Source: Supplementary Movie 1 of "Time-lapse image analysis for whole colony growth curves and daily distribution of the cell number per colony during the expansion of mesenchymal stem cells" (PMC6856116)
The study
The authors culture primary human synovial mesenchymal stem cells (MSCs), taken from the knees of osteoarthritis patients during knee replacement, and develop software to recognise and count the cells in phase-contrast images.

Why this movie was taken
It is the basic recording of the culture, before any software colouring. Synovium was digested with collagenase, filtered, and the nucleated cells plated at 20 cells/cm2 in 6-well plates, in medium with 10% serum at 37 °C. No treatment is compared. Phase contrast, greyscale, no fluorescent marker; one panel, apparently a mosaic of stitched fields. The paper says such primary cultures also contain debris such as tissue fragments and blood cells; nothing in the frames is labelled as cell or debris. The printed clock runs from 0 d to 10 d 12 h. The paper states one image every 6 h for 14 days, but the number of distinct frames suggests about 1 h, so the interval is unsure. Scale bar 500 µm.

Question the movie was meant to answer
What do sparsely plated synovial cells do over days in culture, and how are they arranged across the dish over time?

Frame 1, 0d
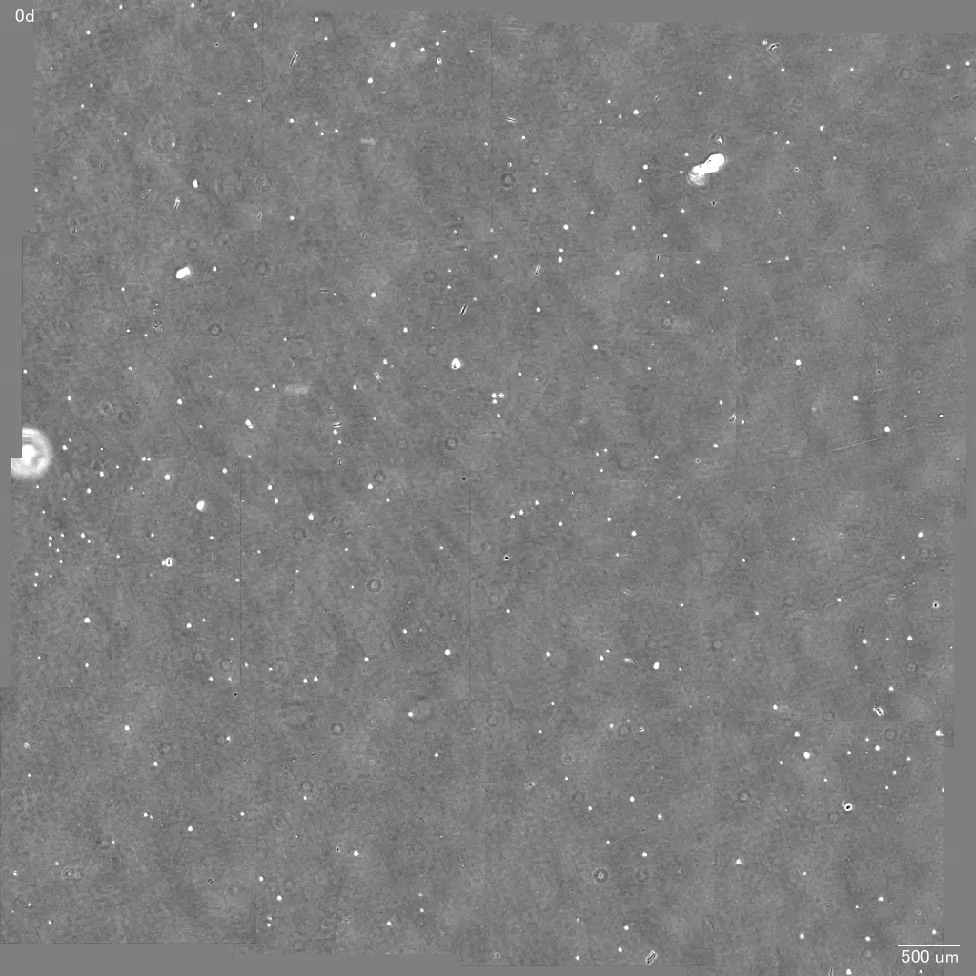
The system is a primary culture of human synovial cells, just released from osteoarthritic knee tissue by collagenase. In the joint lining, the stromal cells, including the MSCs, sit in collagen-rich matrix. Digestion strips that matrix away and leaves them as rounded, suspended cells. In cultures of this kind, survivors bind serum-derived fibronectin and vitronectin on the plastic through integrins, spread into spindle shapes, migrate and, after a lag, divide. A small fraction typically founds colonies, and sparse plating keeps those clones apart. The movie asks which bodies make this transition and how their descendants come to be arranged.

At 0 d no cell has recognisably spread. The dish holds scattered compact, highly refractile bodies, as expected of rounded cells that are unattached or only just settled, and no colonies. A few thin, straight profiles lie among them; so soon after plating these are more likely fibres or marks on the plastic than spread cells. A few much larger bright masses are probably undigested tissue fragments or aggregates. The field is roughly 8 mm across, so 20 nucleated cells/cm² predicts only about a dozen cells, yet well over a hundred bright bodies are present. Many are therefore probably blood cells or debris, unless the true density was higher. Shape alone cannot separate them now; later spreading, movement and division can identify the living adherent cells.

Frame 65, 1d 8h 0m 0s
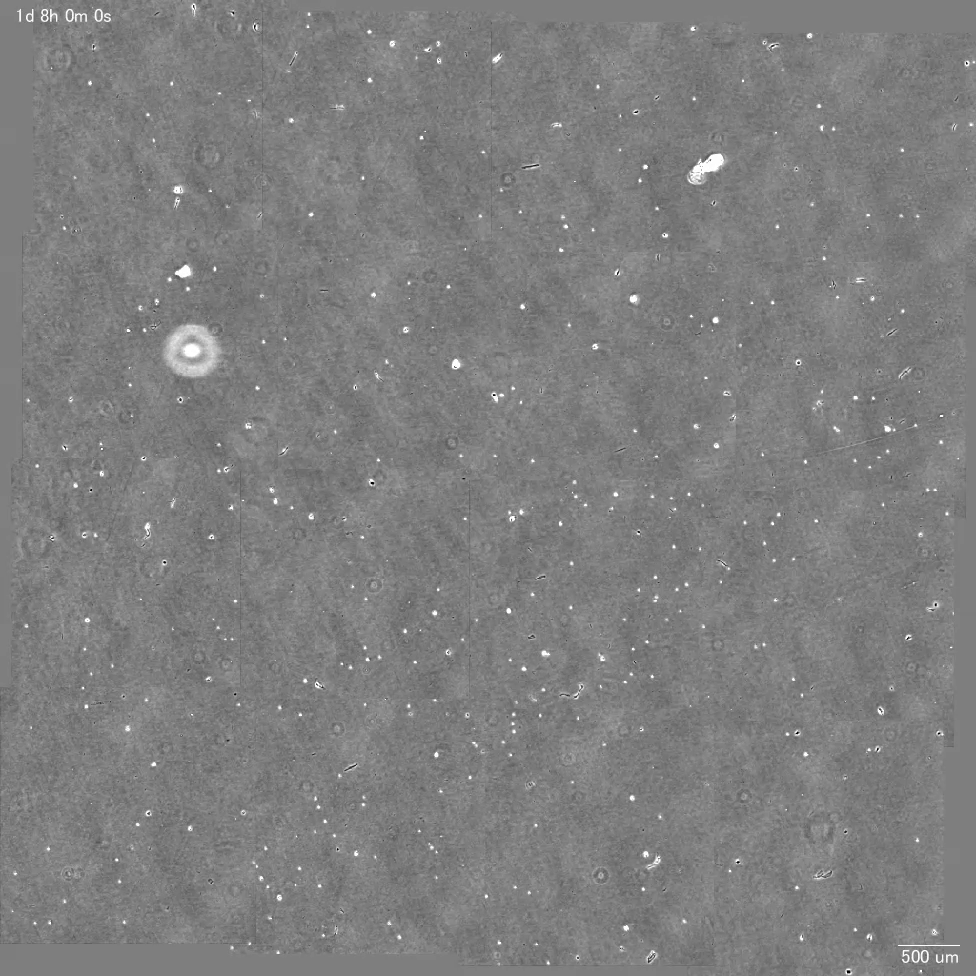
The culture is still settling and attaching: after 32 h no cell has clearly spread and there are no colonies. Most bodies remain compact and refractile, and a minority now look flatter, with darker centres, which may be the first sign of attachment. This long rounded phase is expected after enzymatic release, because cells must first rebuild adhesions to the proteins coating the plastic.

Thin profiles roughly 100-200 µm long have landed since the start, two of them within about 2 h and others by about 1d 4h. They are unlikely to be spread cells. Most keep the same outline from hour to hour, and one dumbbell-shaped body merely swings about a fixed point, so they are more probably fibres or debris that drifted down.

Small bright bodies rise by about two fifths, nearly all within the first 7 h, and then level off while shifting about. That is too early for division after dissociation, so late settling of blood cells and debris is likelier.

The largest fragment stays put, without visible cell outgrowth. The ringed body wanders as a whole, so it is probably a floating droplet or bubble rather than a crawling cell.

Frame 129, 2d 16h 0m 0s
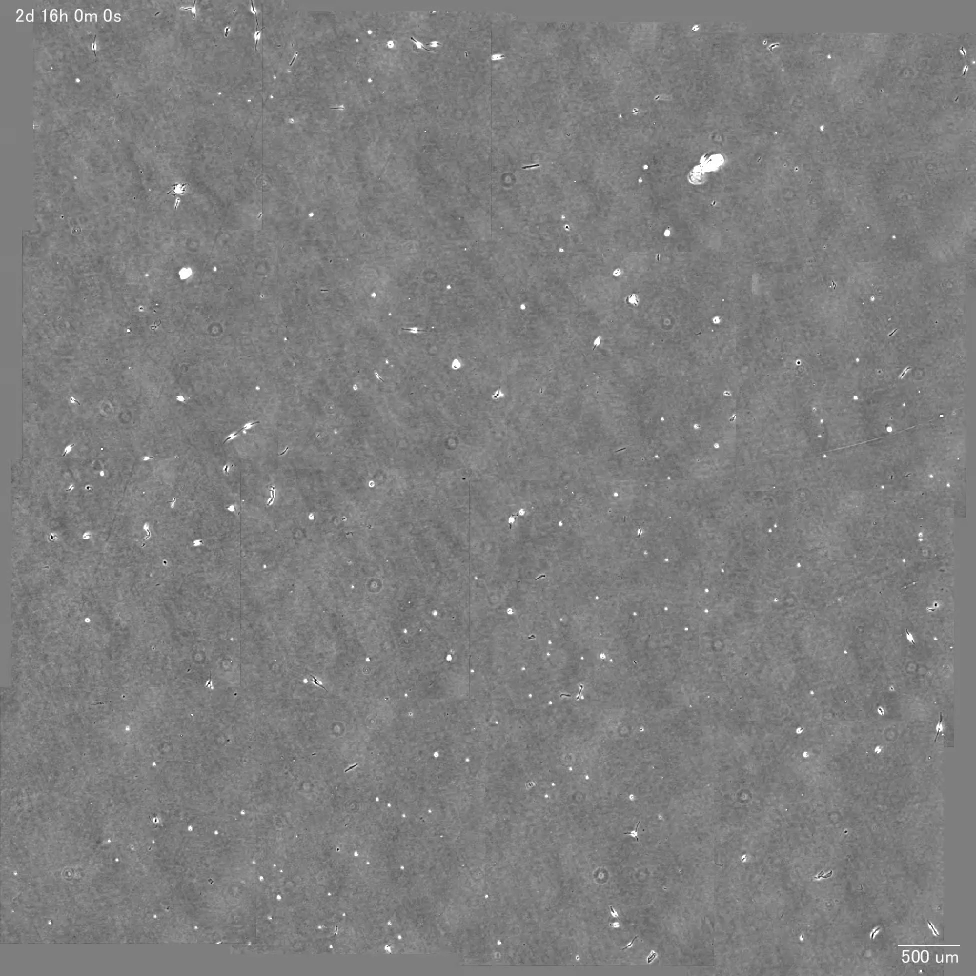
The adherent stromal cells are now separating themselves from the debris, and at least two founders have probably completed a first division. On the left side of the dish, a body that was compact at 1d 8h elongates in place from about 1d 18h. It becomes bright and compact again near 2d 5h, and by 2d 10h is a pair of end-to-end spindles that persists. A second elongated cell about 400-500 µm away rounds up near 2d 6h 30m and is a doublet by about 2d 10h. Spreading, rounding and reappearance as two fit mitosis and re-spreading, although a close neighbour spreading alongside could mimic it.

Elsewhere, other isolated bodies have extended pointed or branched processes, and one nearby spindle has crept roughly 100 µm, consistent with integrin-based adhesion and actin-driven crawling. There are still no colonies.

About two fifths of the small refractile bodies have gone, so these were probably loosely held blood cells or debris that drifted off or broke down; a medium change could also explain the loss. Several long thin profiles remain unchanged, as expected of fibres or marks. The ringed body crosses millimetres between views, confirming that it floats.

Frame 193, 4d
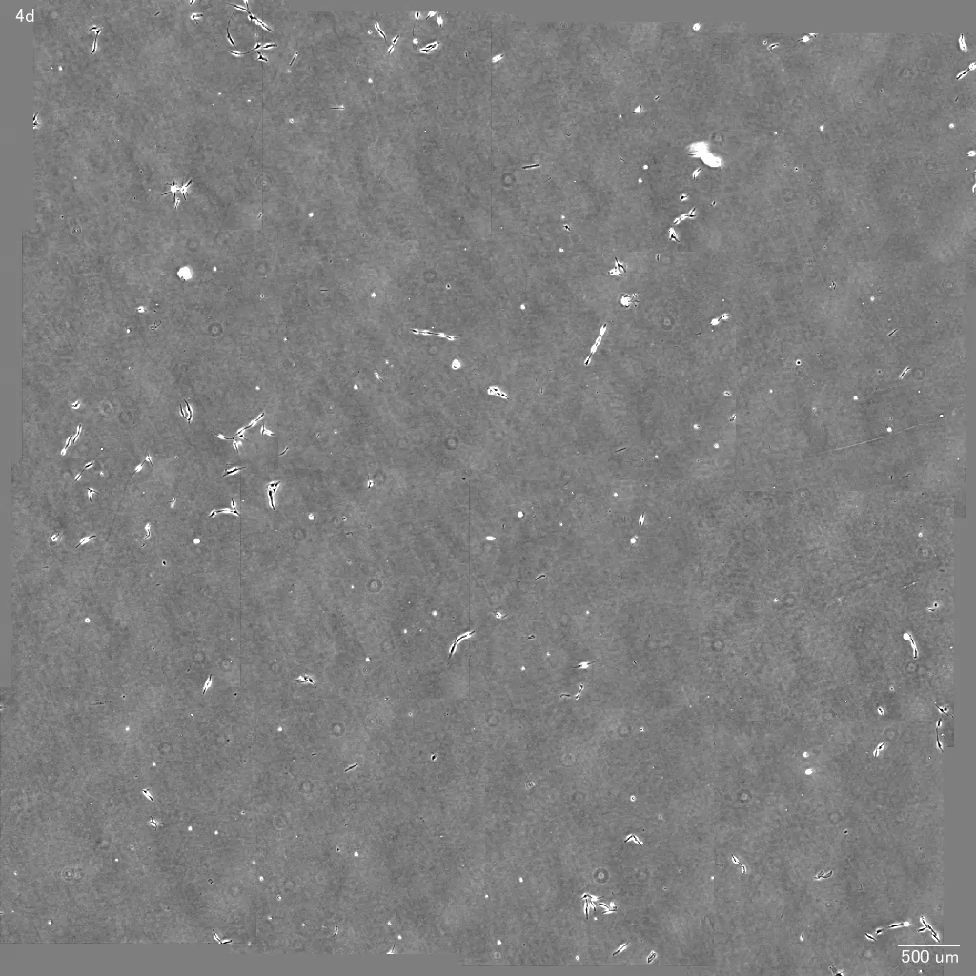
The stromal cells have entered their proliferative phase, and isolated founders are becoming small clones. Near the centre, one spindle cell is a pair by about 3d 8h and a chain of three or four by 4d. A nearby body likewise gives two separated cells. The compact cell below the largest fragment becomes at least three, with several of its cells rounding up together around 3d 21h, which fits mitosis. With no neighbours close enough to have crawled in, division is the best explanation, and the second round probably came within about a day. Daughters often lie end to end, as expected if the mitotic spindle follows the cell's long axis.

The likely 2d founder pair now lies in a group of about five or six, though neighbours may have joined. Clones are unequal: some bodies remain single. Spread groups outnumber the predicted dozen founders, suggesting higher effective seeding.

The largest fragment is a second source of cells. From about 3d 17h a thin process projects from its rim and lengthens into a spindle that has left the fragment by 3d 18h 30m. Half an hour later the fragment swings round and a second spindle lies beside the first. The three cells of the clone below keep their places meanwhile, so these are cells crawling out of, or from beneath, the tissue rather than migrants. The swing shows that the fragment is only loosely held.

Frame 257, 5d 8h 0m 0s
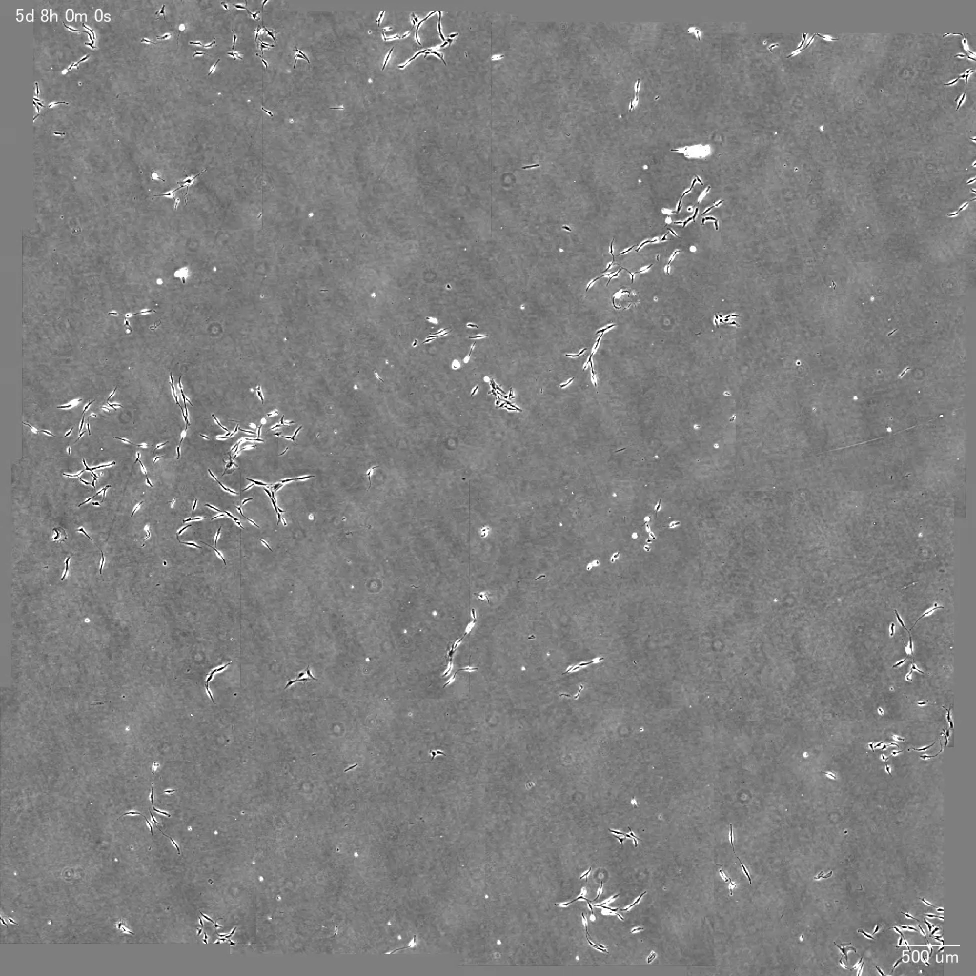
The clones are now in exponential expansion, and the cells spread outward as they multiply. In the left colony cells rise roughly threefold in 32 h, by my rough count, implying about 20 h per doubling if few migrate in. Scattered cells turn round and bright, then spindles lie in their place, as expected of mitosis. Daughters crawl apart instead of piling up, so the colony stays loose, and neighbouring founder groups have begun to interleave; here sparse plating no longer keeps clones apart.

Clones differ in behaviour. One central chain has broken into separate spindles, while its neighbour lengthens and branches. In the left colony, a compact group opens into a three-armed figure over 500 µm wide, probably elongated cells joined end to end. These differences may reflect variation in cell-cell adhesion or motility.

Growth is also unequal: the branched group at upper left gains little and some bodies stay single, while cells below the largest fragment become a band of 20 or more. Open plastic still separates most colonies.

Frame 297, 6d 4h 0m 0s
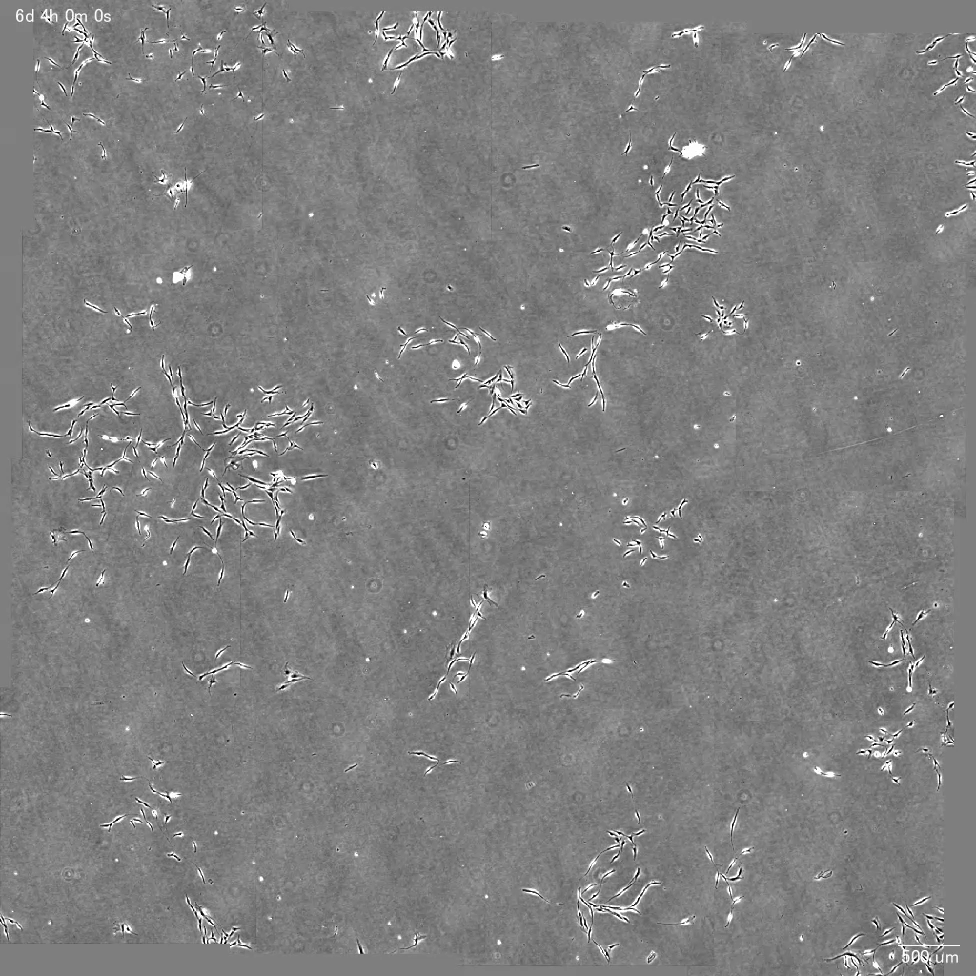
The clones keep doubling, and cells within a clone may share cell-cycle timing. The loose clone right of centre holds about nine or ten cells at 5d 8h. They re-spread as spindles, many turn round and bright together around 6d, and by 6d 4h roughly 20 spindles occupy the site. The compact group to the right of the branched clone likewise brightens near 5d 18h, then opens into a rosette of about a dozen cells. Rounding followed by more spindles points to mitosis, the synchrony probably inherited from a recent common founder.

Clone architecture also persists through growth: the branched clone lengthens and adds arms, while cells below the largest fragment crowd into a dense patch with scattered edges. Probably differing adhesion and motility maintain these forms. In the left colony, cells fill former gaps and link into a looped mesh.

Spindles now touch the largest fragment again. Since cells already emerged from it near 3d 18h, further outgrowth is likely, though arrivals from neighbouring clones remain possible. A few bright bodies still have not multiplied, so they are probably debris or non-dividing cells.

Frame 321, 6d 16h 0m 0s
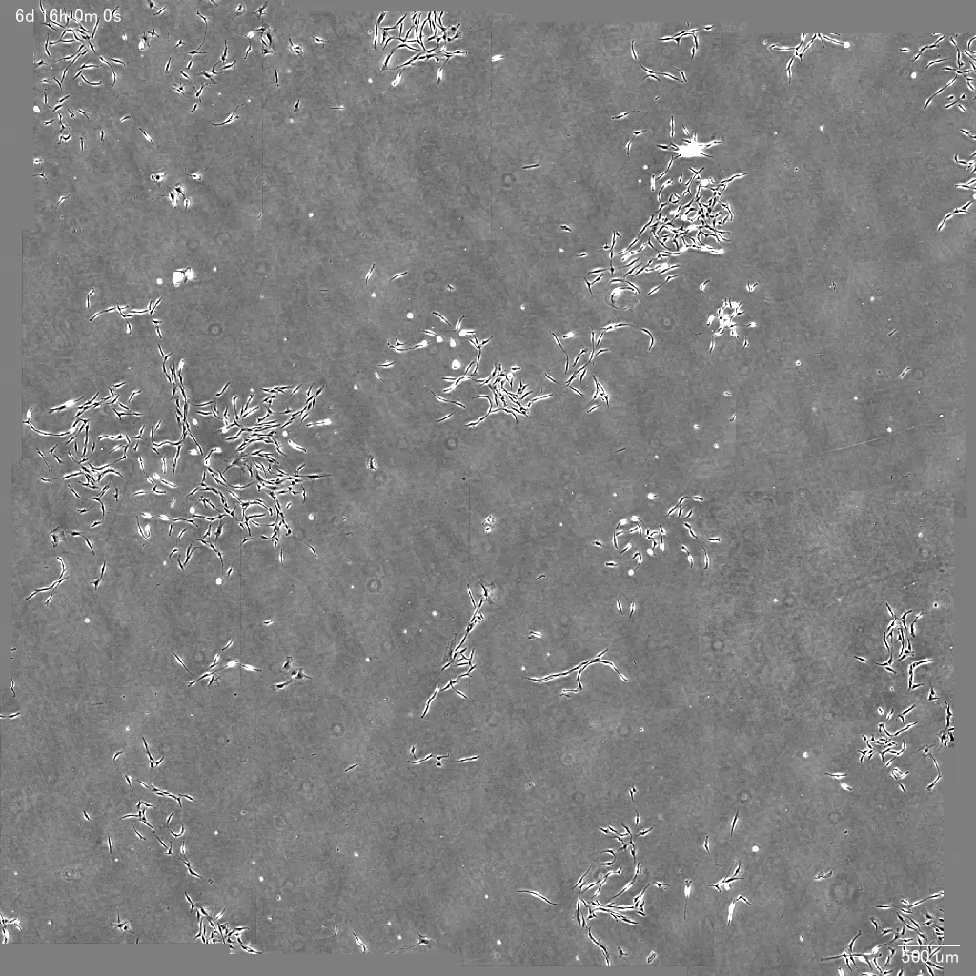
The clones are entering another round of mitosis, and timing within clones again looks partly shared. The rosette's cells turn bright and compact from about 6d 12h, roughly 18-20 h after their last such episode, matching the earlier doubling estimate. In the arc-shaped group near the centre, where descendants of the early chain have met a neighbouring compact clone, about five cells along the chain's side round up together at 6d 16h. Their re-spreading as more spindles would confirm division.

Motility spaces the daughters: left of that arc, two compact neighbours re-spread and crawl from under 100 to over 200 µm apart. The branched clone's long arm also loosens into separate spindles, so end-to-end contacts are probably transient.

Below the largest fragment, proliferating cells pack into a swirling patch, probably aligning by crowding. Spindles now radiate from the fragment itself, strengthening the case for outgrowth, though arriving cells remain possible. The left colony's upper column reaches the branched group above, further blurring clone boundaries.

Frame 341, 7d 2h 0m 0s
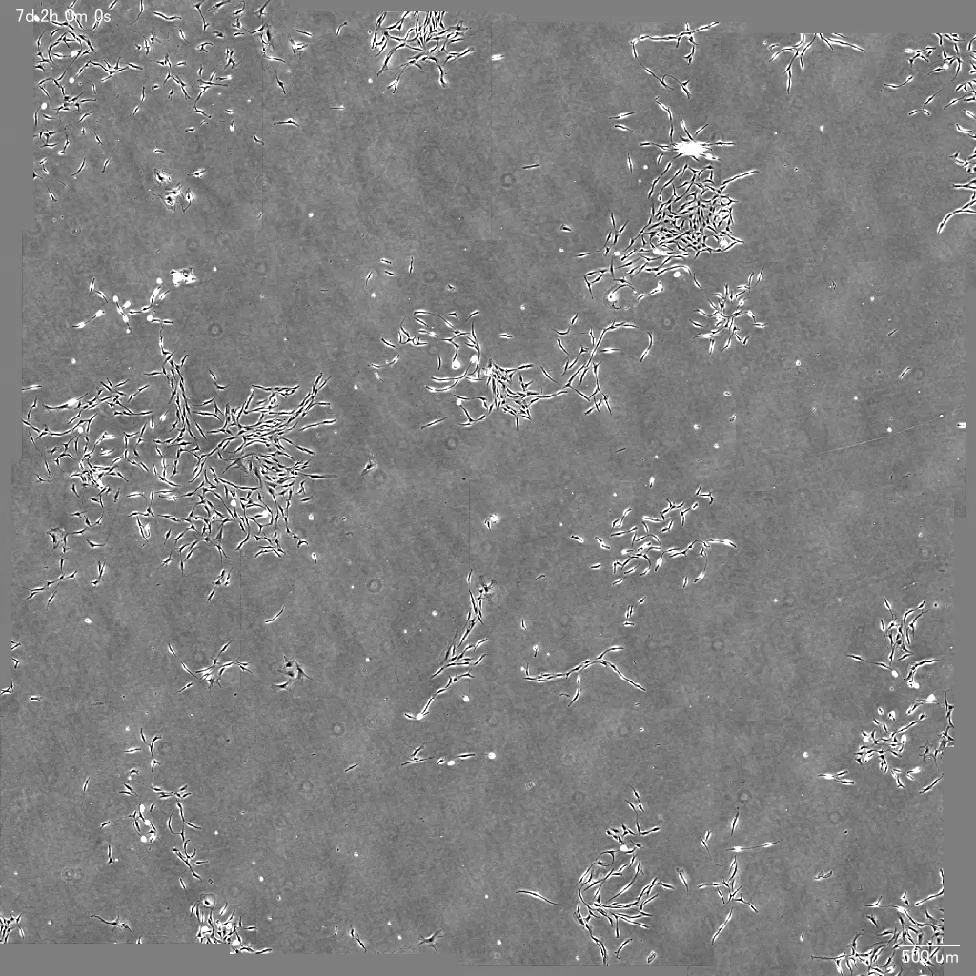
The clones complete another round of division, confirming the prediction from 6d 16h: the rounded cells of the arc-shaped group re-spread within about two hours as more spindles. One bright body beside them stays round throughout, so brightness alone does not identify mitosis.

The clearest case is an isolated pair above that group. Both cells are round near 6d 22h, and four short spindles lie there from about 7d, suggesting sisters that inherited similar cycle timing; in other mammalian cells, sisters and even cousins have correlated cycle lengths (PMC7018508). The loose clone right of centre rounds around 6d 16h-21h, about 18 h after its last episode, then re-spreads; the rosette opens into roughly 20 spindles. Clones are out of phase with each other: the cells above the left colony only now round up, so a shared trigger such as a medium change is unlikely.

Motility and growth now link neighbours: a chain of spindles joins the arc-shaped group to the branching group on its right. Below the largest fragment, crowding has not visibly stopped growth, and the patch nearly reaches the fragment's radiating cells.

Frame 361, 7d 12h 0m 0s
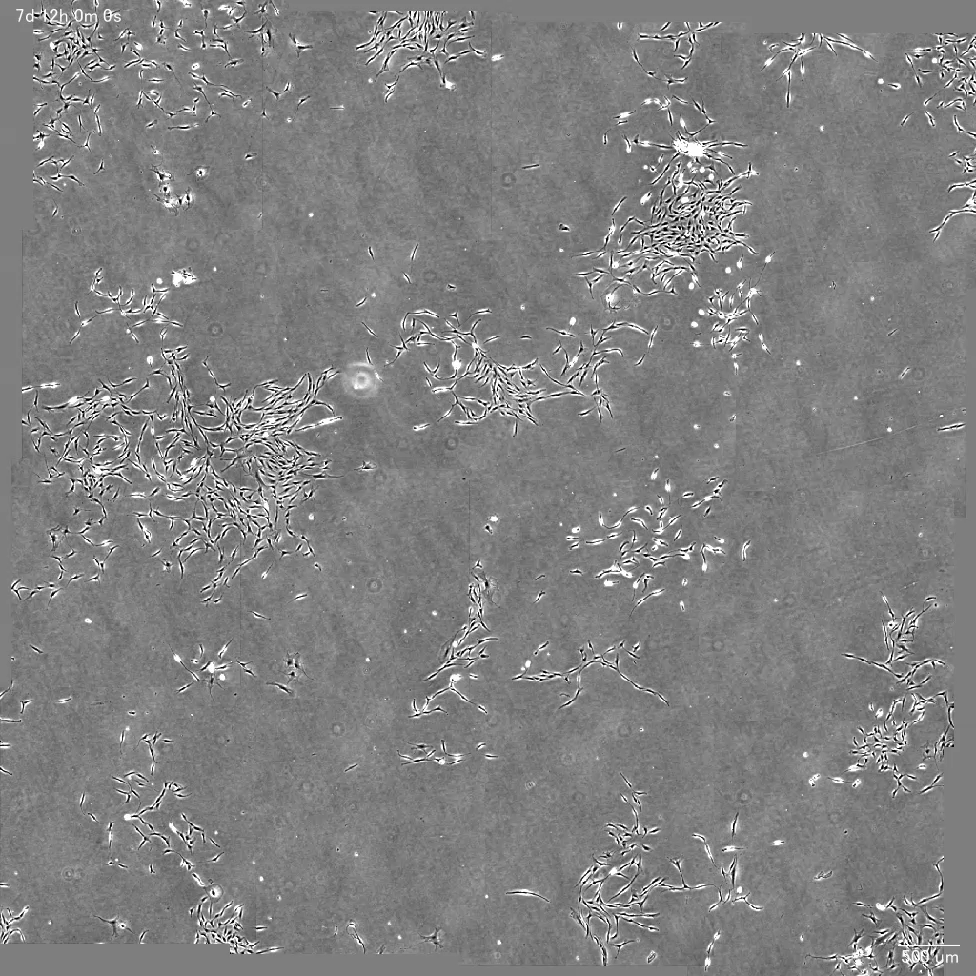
The clones keep cycling on their own schedules, but the shared timing is loosening. Many rosette cells turn bright and compact from about 7d 7h, roughly 18-19 h after their last episode, and some are re-spreading by 7d 12h. Individual mitoses usually take about an hour, so this several-hour spell probably reflects staggered divisions. The loose clone right of centre follows, with more bright cells from about 7d 8h 30m, again near its earlier interval. The arc-shaped group does not: some 20-22 h after its chain side rounded together, only scattered cells are bright. It mixes at least two founder lines, which would blur any wave, and its cycles may also have drifted apart or lengthened.

Above the left colony, the rounded cells have re-spread as a branching group of spindles, as expected after division. The descendants of the isolated pair crawl apart by roughly 100-200 µm.

The dense patch now meets the fragment's radiating cells. Bright round bodies gather at this junction, probably dividing cells, though cells shed from the fragment would look similar. In the left colony, spindles pack into more aligned streams, probably through crowding.

